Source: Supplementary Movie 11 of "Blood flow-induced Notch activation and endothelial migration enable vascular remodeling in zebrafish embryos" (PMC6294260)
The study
The authors image the trunk of living zebrafish embryos, where intersegmental vessels (ISVs) all start as arterial and are remodelled into a network of arteries and veins. A venous sprout from the posterior cardinal vein can connect to an ISV. They test what blood flow and Notch signalling do in this process.

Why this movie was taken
It follows a Notch reporter in individual ISVs during remodelling. The embryo is Tg(Tp1:d2GFP; fli1a:lifeactCherry), with no treatment stated. Destabilised GFP (d2GFP, green) reports Notch signalling through 12xCSL Notch-responsive elements; lifeactCherry (magenta) marks all endothelial cells (ECs). Three panels: left, merge; middle, d2GFP alone; right, lifeactCherry alone (both single channels in inverted grey, signal dark). Red arrows point to arterial ISVs; green arrows point to d2GFP-expressing ECs. The printed clock runs from 30 to 44 hours post fertilisation (hpf). Frame interval and scale are not stated.

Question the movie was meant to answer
How does the Notch reporter signal behave over time in individual ISVs during remodelling, and does it differ between vessels?

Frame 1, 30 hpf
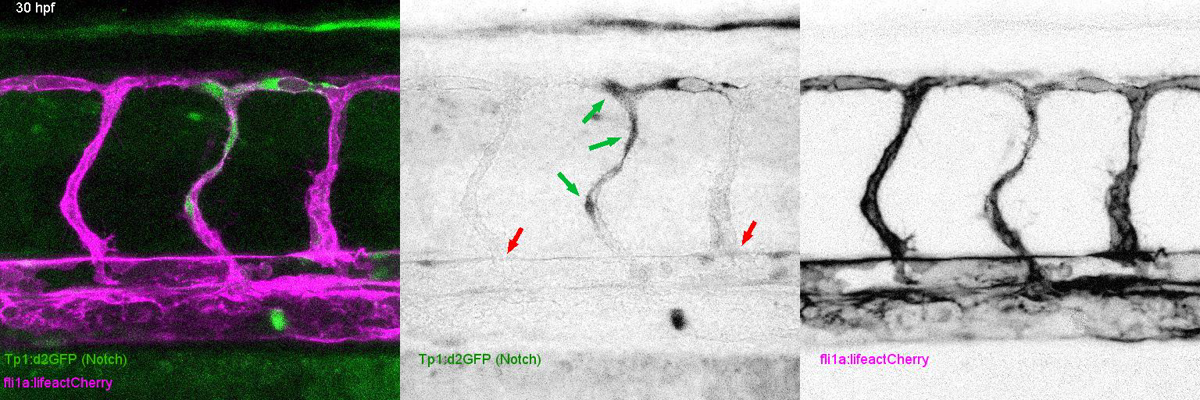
Three intersegmental vessels (ISVs) climb from the axial vessels to the dorsal longitudinal anastomotic vessel (DLAV), which already links their tops. All began as sprouts from the dorsal aorta; during remodelling, a venous sprout from the posterior cardinal vein can connect to an ISV and convert it to a vein, while others stay arterial. Notch signalling promotes arterial identity: cleaved receptor enters the nucleus and, with CSL proteins, activates target genes. The Tp1 reporter reads that activity, and because d2GFP is degraded within hours, its signal follows recent rather than accumulated signalling. The movie asks when and where each ISV's endothelial cells signal, and whether vessels differ.

At 30 hpf they already do. The middle ISV has several d2GFP-positive cells along its middle and upper parts, continuing into the adjoining DLAV on both sides, while its base shows little. The two ISVs marked arterial are nearly reporter-negative, so arterial connection and strong current Notch output do not coincide here. The middle vessel's base extends across the aorta toward the vein, perhaps a venous connection, though overlap in projection could mimic one. Short protrusions on the right ISV suggest its endothelium is still motile. The d2GFP band well dorsal to the DLAV lies outside these vessels; flow in the ISVs cannot be judged from this frame.

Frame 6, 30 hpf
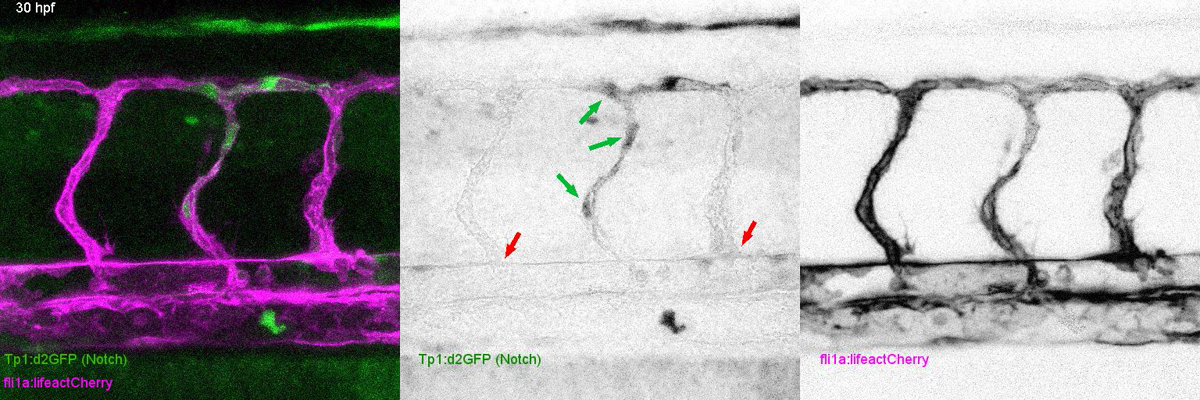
Notch output keeps the same vessel-to-vessel pattern within this clock hour. The middle ISV's cells still carry d2GFP in its elbow, upper segment and adjoining DLAV, and the two arterial ISVs stay almost negative. The middle vessel's stem signal has dropped by roughly a fifth to a third, while the DLAV cell stays strong. With a short-lived reporter this could be an early fall in signalling, but thinning of the cells or slight focus drift would look similar.

The endothelium changes more clearly. The middle ISV's lower end now reads as a continuous stalk crossing the aorta toward the vein, with fine filopodia just above the aorta, which strengthens the case for a venous connection without proving an open lumen. The oval space in the DLAV beside this vessel has flattened, probably an unstable, partly perfused lumen. The isolated d2GFP-positive cell near the vein goes from compact to lobed without leaving its place; it lacks obvious lifeactCherry, so it is probably a non-endothelial cell.

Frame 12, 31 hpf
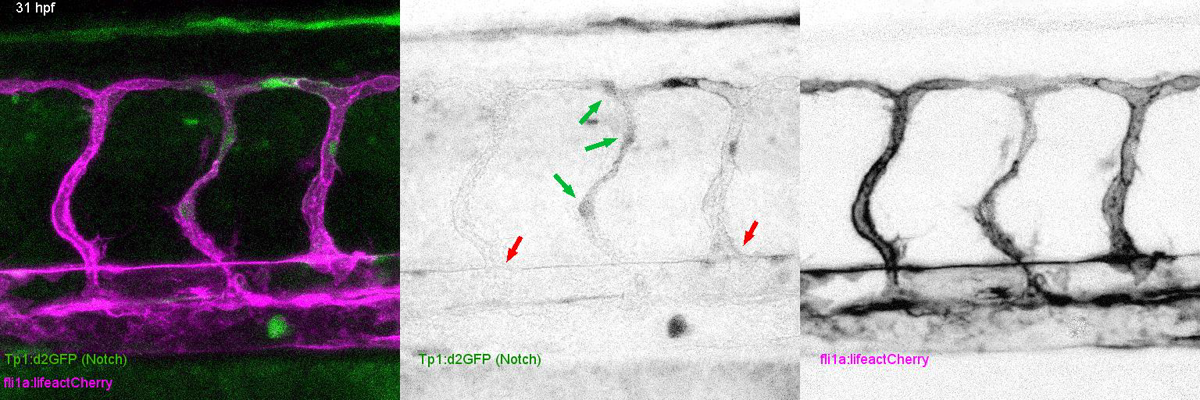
Notch output is now appearing in a vessel marked arterial. The right ISV, almost reporter-negative before, gains a faint d2GFP-positive cell in its upper stem, which strengthens over the interval while holding roughly the same position. That fits a resident endothelial cell switching the reporter on better than a positive cell crawling down from the DLAV, though movement into focus could contribute. Maturation lag means the signalling itself began earlier. The left ISV stays negative, so even the arterial vessels are not synchronised.

The middle ISV still holds signal in its elbow and adjoining DLAV, but its stem is weaker overall, consistent with declining Notch activity without proving it. Its elbow extends fine filopodia. lifeactCherry is dense where its base meets the vein, and a short, faint process grows dorsally beside that base, perhaps a venous-derived sprout. The right ISV's top has clearer walls, probably as its lumen opens. The DLAV space beside the middle vessel repeatedly opened and narrowed, supporting an unstable lumen rather than one-way collapse.

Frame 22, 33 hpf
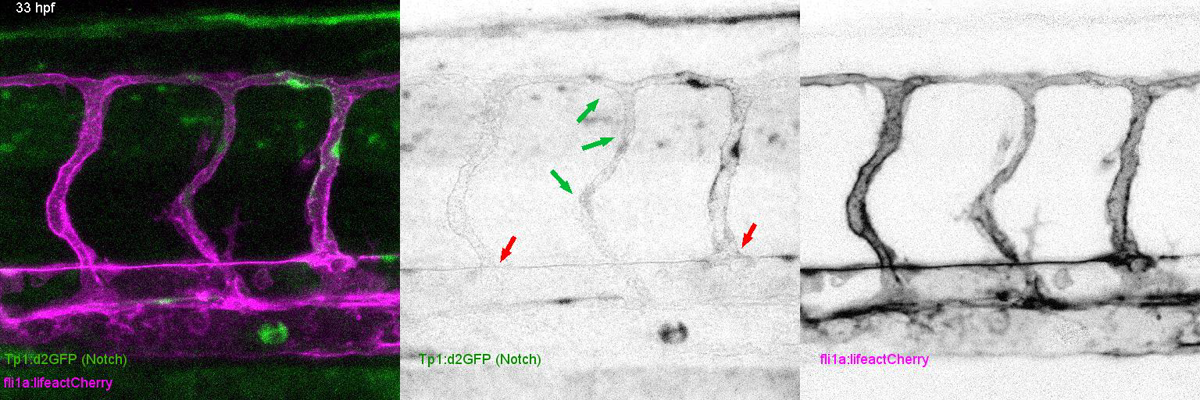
Notch output is now moving in opposite directions in neighbouring vessels. In the right, arterial ISV, the upper-stem cell brightens stepwise at nearly the same place, and d2GFP then outlines the vessel walls down toward the aorta. Cytoplasmic reporter in flattened endothelium around a lumen would look like this, so either more resident cells have switched on or the first cell's thin body is filling. In the middle ISV the elbow and upper-stem signals fade by about half. A rise next door argues against bleaching or a general focus shift. The left arterial ISV remains nearly negative, so timing still differs between arteries.

The two d2GFP-positive cells in the DLAV on either side of the middle ISV's top move apart. One travels toward the right ISV, covering about a quarter of the distance between vessels in under two hours; the other starts toward the left ISV. Positive cells are therefore leaving this vessel's top while those in its stem fade near their places. The stem keeps its lifeactCherry and becomes smoother, so it remains lined, but not necessarily by the same cells: the study reports that venous cells can displace arterial ones in a venous ISV.

Beside its base, the faint process has lengthened and branched, possibly a venous-derived sprout at another depth. The link to the vein looks fainter.

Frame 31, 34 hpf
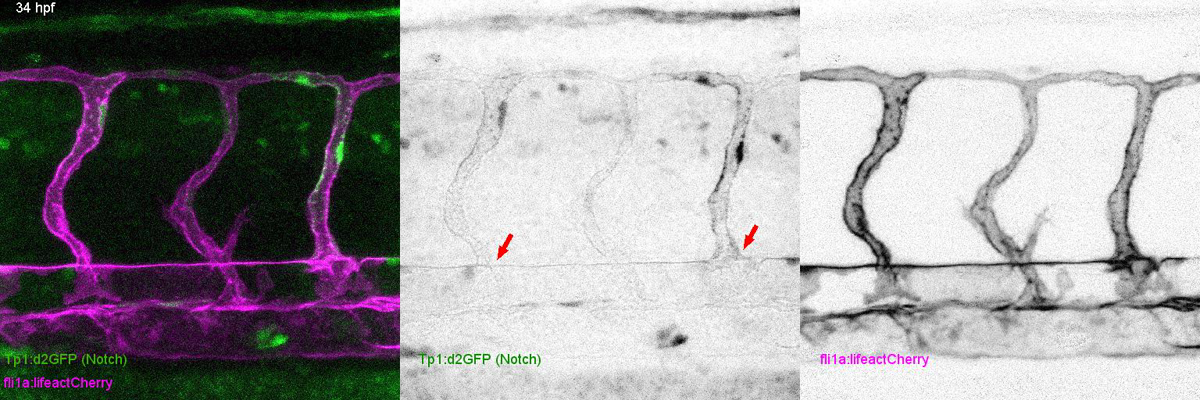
Notch output is now rising in both vessels marked arterial. The left ISV, nearly negative until now, gains a d2GFP-positive cell in its upper stem, faint at first and then stronger at the same place. As in the right ISV, this fits a resident endothelial cell switching on, about three hours later than its neighbour. The right ISV's cell remains strong, with reporter still along its walls. The middle ISV falls to a faint outline while endothelium still lines it. Lower Notch activity in resident cells and replacement by reporter-negative venous cells would both look like this. The DLAV cell that sat beside its top keeps moving toward the left ISV with weak reporter, so part of the earlier signal has left this vessel rather than switched off.

Beside the middle vessel's base, the branched process becomes a thicker spike with fine tip filopodia. It now meets the ISV in a Y just above the aorta, sharing a stalk that crosses to the vein. This supports a venous sprout joined to the ISV, with one tip still exploring, rather than a separate structure at another depth. The stalk's width suggests a lumen may be opening, but flow is not shown. Reporter loss preceded this clear junction, though the connection itself may have formed earlier.

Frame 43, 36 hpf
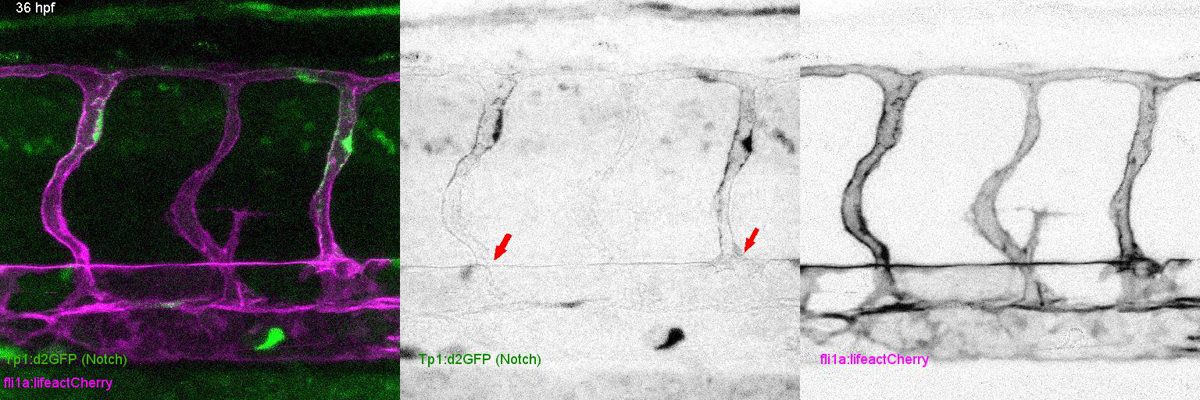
Notch output is consolidating in the two arterial ISVs while the middle vessel stays almost reporter-negative. In the left ISV, the upper-stem cell brightens steadily in place and d2GFP increasingly outlines the walls above and below it. This follows the sequence seen earlier in the right ISV, so the two arteries seem to run a similar programme hours apart. The right ISV keeps its strong cell, now more angular, and its wall signal, though its lower stem narrows. The positive DLAV cell beside it fades, so signalling is not rising in every endothelial cell.

The middle ISV remains joined to the stalk that curves down to the vein, consistent with a venous connection outlasting the loss of Notch output. Its side branch persists and then its tip spreads into a T, with long filopodia reaching both ways along the body axis, near the level of the ISV's elbow. It is probably sensing a boundary such as the horizontal myoseptum, where venous-derived lymphatic precursors are known to settle; its fate is not shown.

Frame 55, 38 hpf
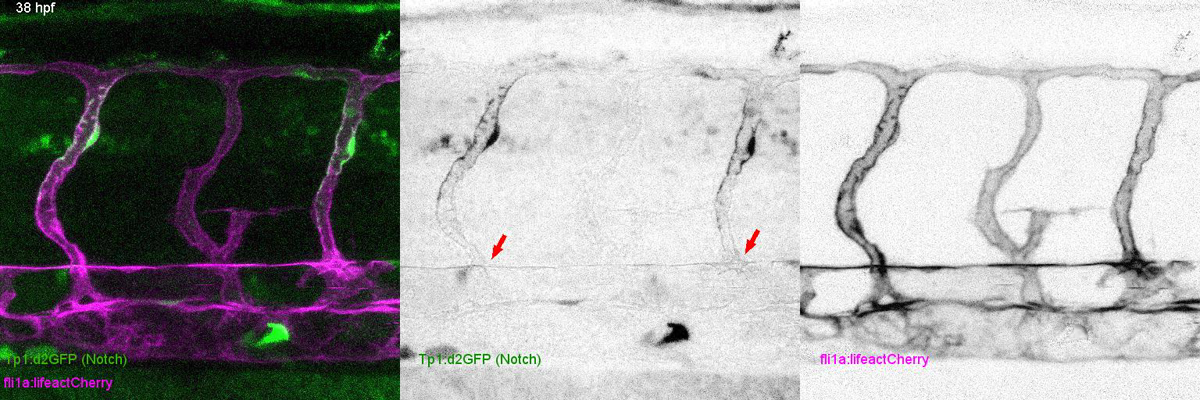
Notch output holds in the two arterial ISVs but is still absent from the middle one, so the vessels now differ in a sustained way. In the left ISV the upper-stem cell stays positive as its body shifts slightly ventrally and bulges from the wall, with d2GFP outlining the upper half of the vessel. The right ISV's cell becomes slimmer but keeps about the same total reporter, so its signalling appears sustained rather than past its peak.

The middle ISV's side branch thickens at its base until the two limbs meet in a clear V above the aorta. Its T-shaped tip keeps one long filopodium, mostly on one side and reaching nearly to the right ISV, near the same dorsal level, which supports a pause at a boundary. The shared stalk now shows paired walls, probably an opening lumen. The ISV's elbow narrows and forms a shoulder with brief filopodia, suggesting its cells are rearranging. A stalk also spans from the left arterial ISV's base to the vein, so apparent venous contact alone may not abolish Notch output. In other embryos most future arterial ISVs make such connections transiently (PMC6737902).

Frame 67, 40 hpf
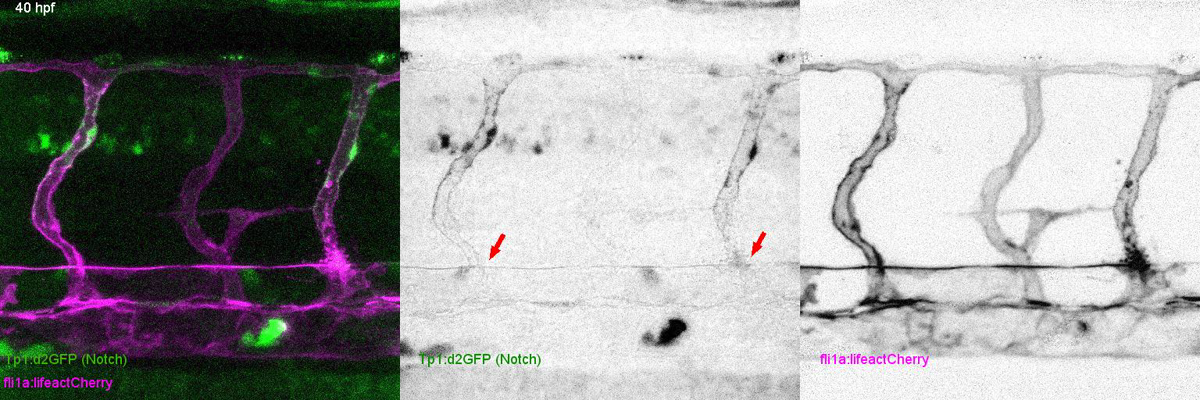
An endothelial cell in the lower right arterial ISV probably breaks down. lifeactCherry first gathers at the vessel's root on the aorta, then within about half an hour the lower stem fills with beads and rounded blebs, with a fragment beside it. This looks more like blebbing or apoptotic fragmentation than ordinary rearrangement; pruning or light damage could be the cause. The upper stem stays intact. As the root condenses, a lifeactCherry clump appears in the vein below it. Over about half an hour it shifts toward the isolated d2GFP-positive cell, then is gone as that cell carries a lifeactCherry spot. This may be uptake of debris or a passing cell overlapping it.

Notch output persists in both arterial ISVs but changes unequally. The right ISV's upper-stem cell shrinks and loses about two fifths of its reporter, while the left one changes little. A further d2GFP-positive endothelial cell appears at the corner where the right ISV meets the DLAV, so output is lost in one cell and gained in another of the same artery. The middle ISV stays negative. Its side branch again reaches both ways, one process spanning nearly to the right ISV, so it is still exploring at that level.

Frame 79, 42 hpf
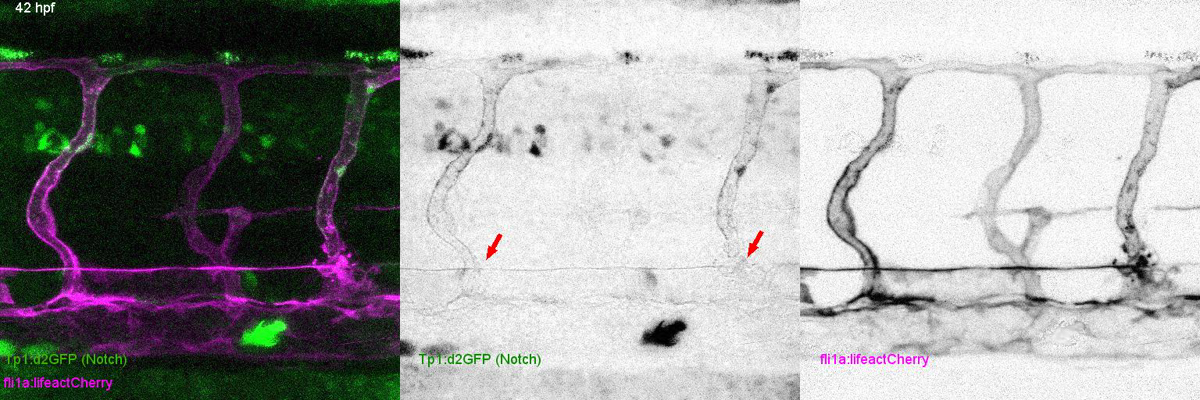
Notch output shifts between cells of the right arterial ISV, while the middle, vein-linked ISV stays negative. The right ISV's upper-stem cell moves ventrally by nearly a tenth of the vessel's height and shrinks to a small spot carrying about half its earlier reporter. Meanwhile the positive cell at its corner with the DLAV strengthens. The left ISV's cell flattens into the wall and dims, though thin d2GFP outlines remain in both vessels. Non-endothelial cells beside the left ISV, probably in the spinal cord, brighten, so general bleaching is unlikely. Notch output therefore falls in individual cells rather than throughout the arterial endothelium, although flattening also spreads the reporter.

Blebs at the right ISV's root persist and climb the lower stem, then gather mostly beside the aorta as the walls above look smoother. The stem still reaches its root, so cell damage has not visibly severed the vessel. The lifeactCherry spot on the isolated cell near the vein soon disappears, making passing overlap likelier than engulfment.

The middle vessel's side branch keeps processes both ways along the body axis, and the one crossing the ISV gains a thicker tip, probably stabilising along the myoseptum.

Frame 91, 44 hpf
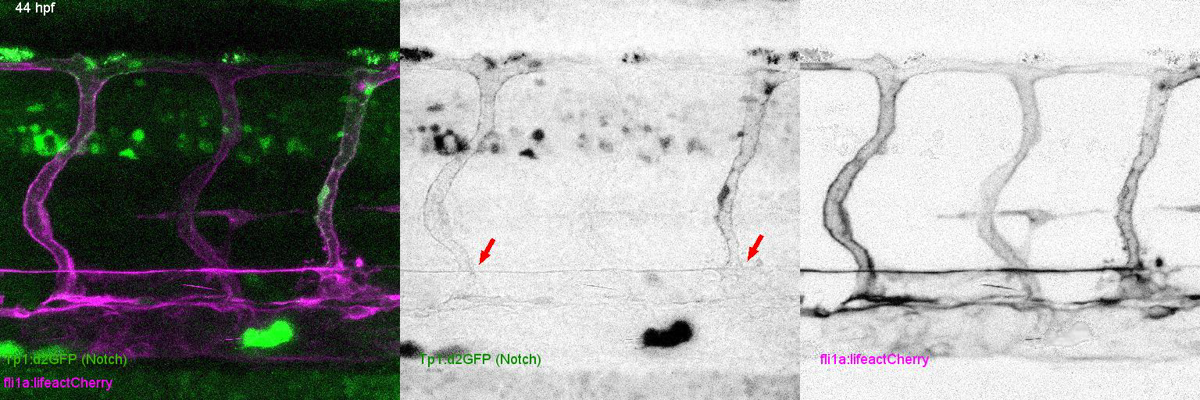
Notch output rises again in one cell of the right arterial ISV. Its d2GFP-positive cell about doubles in area and total reporter while moving steadily ventrally, by a further tenth of the vessel's height, toward the aorta. Arterial ISV flow normally runs dorsally, so it is probably migrating against flow; in other embryos most arterial-ISV endothelial cells polarise this way (PMC6737902), though flow in this vessel is not shown here. The positive cell at the vessel's corner with the DLAV also remains and brightens. The left ISV loses its distinct positive cell and keeps only faint outlines; the middle ISV remains negative. Arterial vessels thus retain reporter, but unevenly between cells and over time.

The right ISV's root recovers. Its blebs diminish, the lower walls become smoother and the stem stays attached to the aorta, with fragments still nearby, so the damage was local and survivable.

The middle vessel's side branch draws its mass up to the myoseptum level: its limb thins sharply, leaving a spindle-like body with long processes and only a faint strand down to the ISV base. This strengthens the case for a lymphatic precursor pulling away, although it has not visibly separated.

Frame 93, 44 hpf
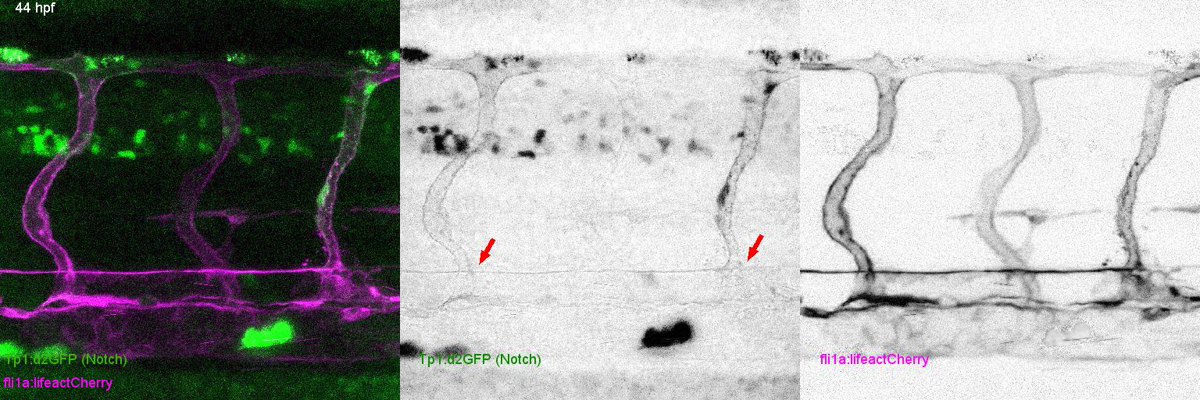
Notch output keeps its late pattern over these last minutes: both arterial ISVs carry low, wall-spread d2GFP, the right one also has two distinct positive cells, and the vein-linked middle ISV stays negative. In the right ISV, the migrating cell pauses its ventral advance and lengthens along the wall at nearly unchanged brightness, so its Notch output appears to hold. The cell at the corner with the DLAV stays strong. The left ISV still shows only outlines. Neighbouring arteries therefore end the recording with unequal reporter despite sharing the arterial label.

A dense lifeactCherry fragment beside the right ISV's root disappears from above the aortic wall, and a similar one lies between aorta and vein, where fragments had also sat earlier. It may have moved ventrally, but a second fragment would look the same; debris, a phagocyte's cargo or a motile cell remnant are all possible. Small blebs linger, but the stem stays attached to its root.

A faint limb still ties the middle vessel's side branch to the ISV base. Its long processes at the myoseptum level barely change, consistent with a lymphatic precursor settling there, though its fate remains open.

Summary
Intersegmental vessels (ISVs) begin as sprouts from the aorta; venous sprouts then convert some to veins, and Notch signalling promotes arterial identity. At 30 hpf Notch output was strongest in the middle ISV, while the two vessels marked arterial were nearly negative. The middle ISV's reporter fell from the start, was faint by 33 hpf and nearly gone by 36 hpf. Cells in its stem faded near their places, while two positive cells flanking its top moved apart along the DLAV. A side branch joined it in a clear Y above the aorta by 34 hpf, with a stalk reaching the vein; the authors' legend calls it venous, although flow and an open connection were not shown. Meanwhile resident cells switched the reporter on in the right ISV from 31 hpf and in the left from about 34 hpf, and d2GFP then outlined both vessels' walls. These bright cells later faded, moved or flattened, but wall signal remained to 44 hpf, and another positive cell arose at the right ISV's DLAV corner from about 40 hpf. The side branch spread along the probable myoseptum, and the right ISV's root survived local blebbing.

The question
The movie clearly shows that Notch reporter signal is dynamic and differs between vessels. The middle ISV went from positive (30 hpf) to faint (33 hpf) to nearly negative (36 hpf onward). The arterial ISVs began nearly negative, gained signal at different times (right by 33 hpf, both by 36 hpf), and kept it unevenly at 42 and 44 hpf. Opposite trends in neighbours argue against bleaching or general focus drift.

It only partly links signal to fate. Sustained late output matched the arterial label, but early output did not. In other embryos, Notch-positive ISVs at the time of venous connection mostly stayed arteries and negative ones mostly became veins (PMC6737902), which fits the order here. Three vessels and reporter delay leave open whether Notch loss precedes, causes or follows venous connection. The movie also cannot separate cells that lower Notch activity from positive cells replaced by negative venous ones.

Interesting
1. The right ISV's Notch-positive cell lies clearly further ventral at 42 and 44 hpf than at 36 hpf, having moved about a quarter of the vessel's height, mostly after 40 hpf. It may be migrating against flow toward the aorta; I am moderately sure it is one cell. A companion movie is captioned as showing that arterial cells do not migrate in an arterial ISV, so the nearby cell damage may matter. Endothelial nuclear tracking with labelled blood cells, with and without flow, would test this.

2. The right ISV's root blebs around 40–42 hpf, then smooths while staying attached. Neighbouring endothelium may repair a dying cell's gap, though light damage could be the trigger. The blebbing is clear, death uncertain. A live apoptosis reporter, lower light dose and dye angiography would separate these.

3. Two Notch-positive cells beside the middle ISV's top move apart along the DLAV, clearly between 31 and 36 hpf, toward the two arterial ISVs. Part of the vein's Notch loss may therefore be departure of positive cells, perhaps pushed or drawn by flow; the movement is clear, the cause unknown. Photoconverting single cells at 30 hpf and following them with an arterial and a venous marker would show which cells leave, switch off or are replaced.

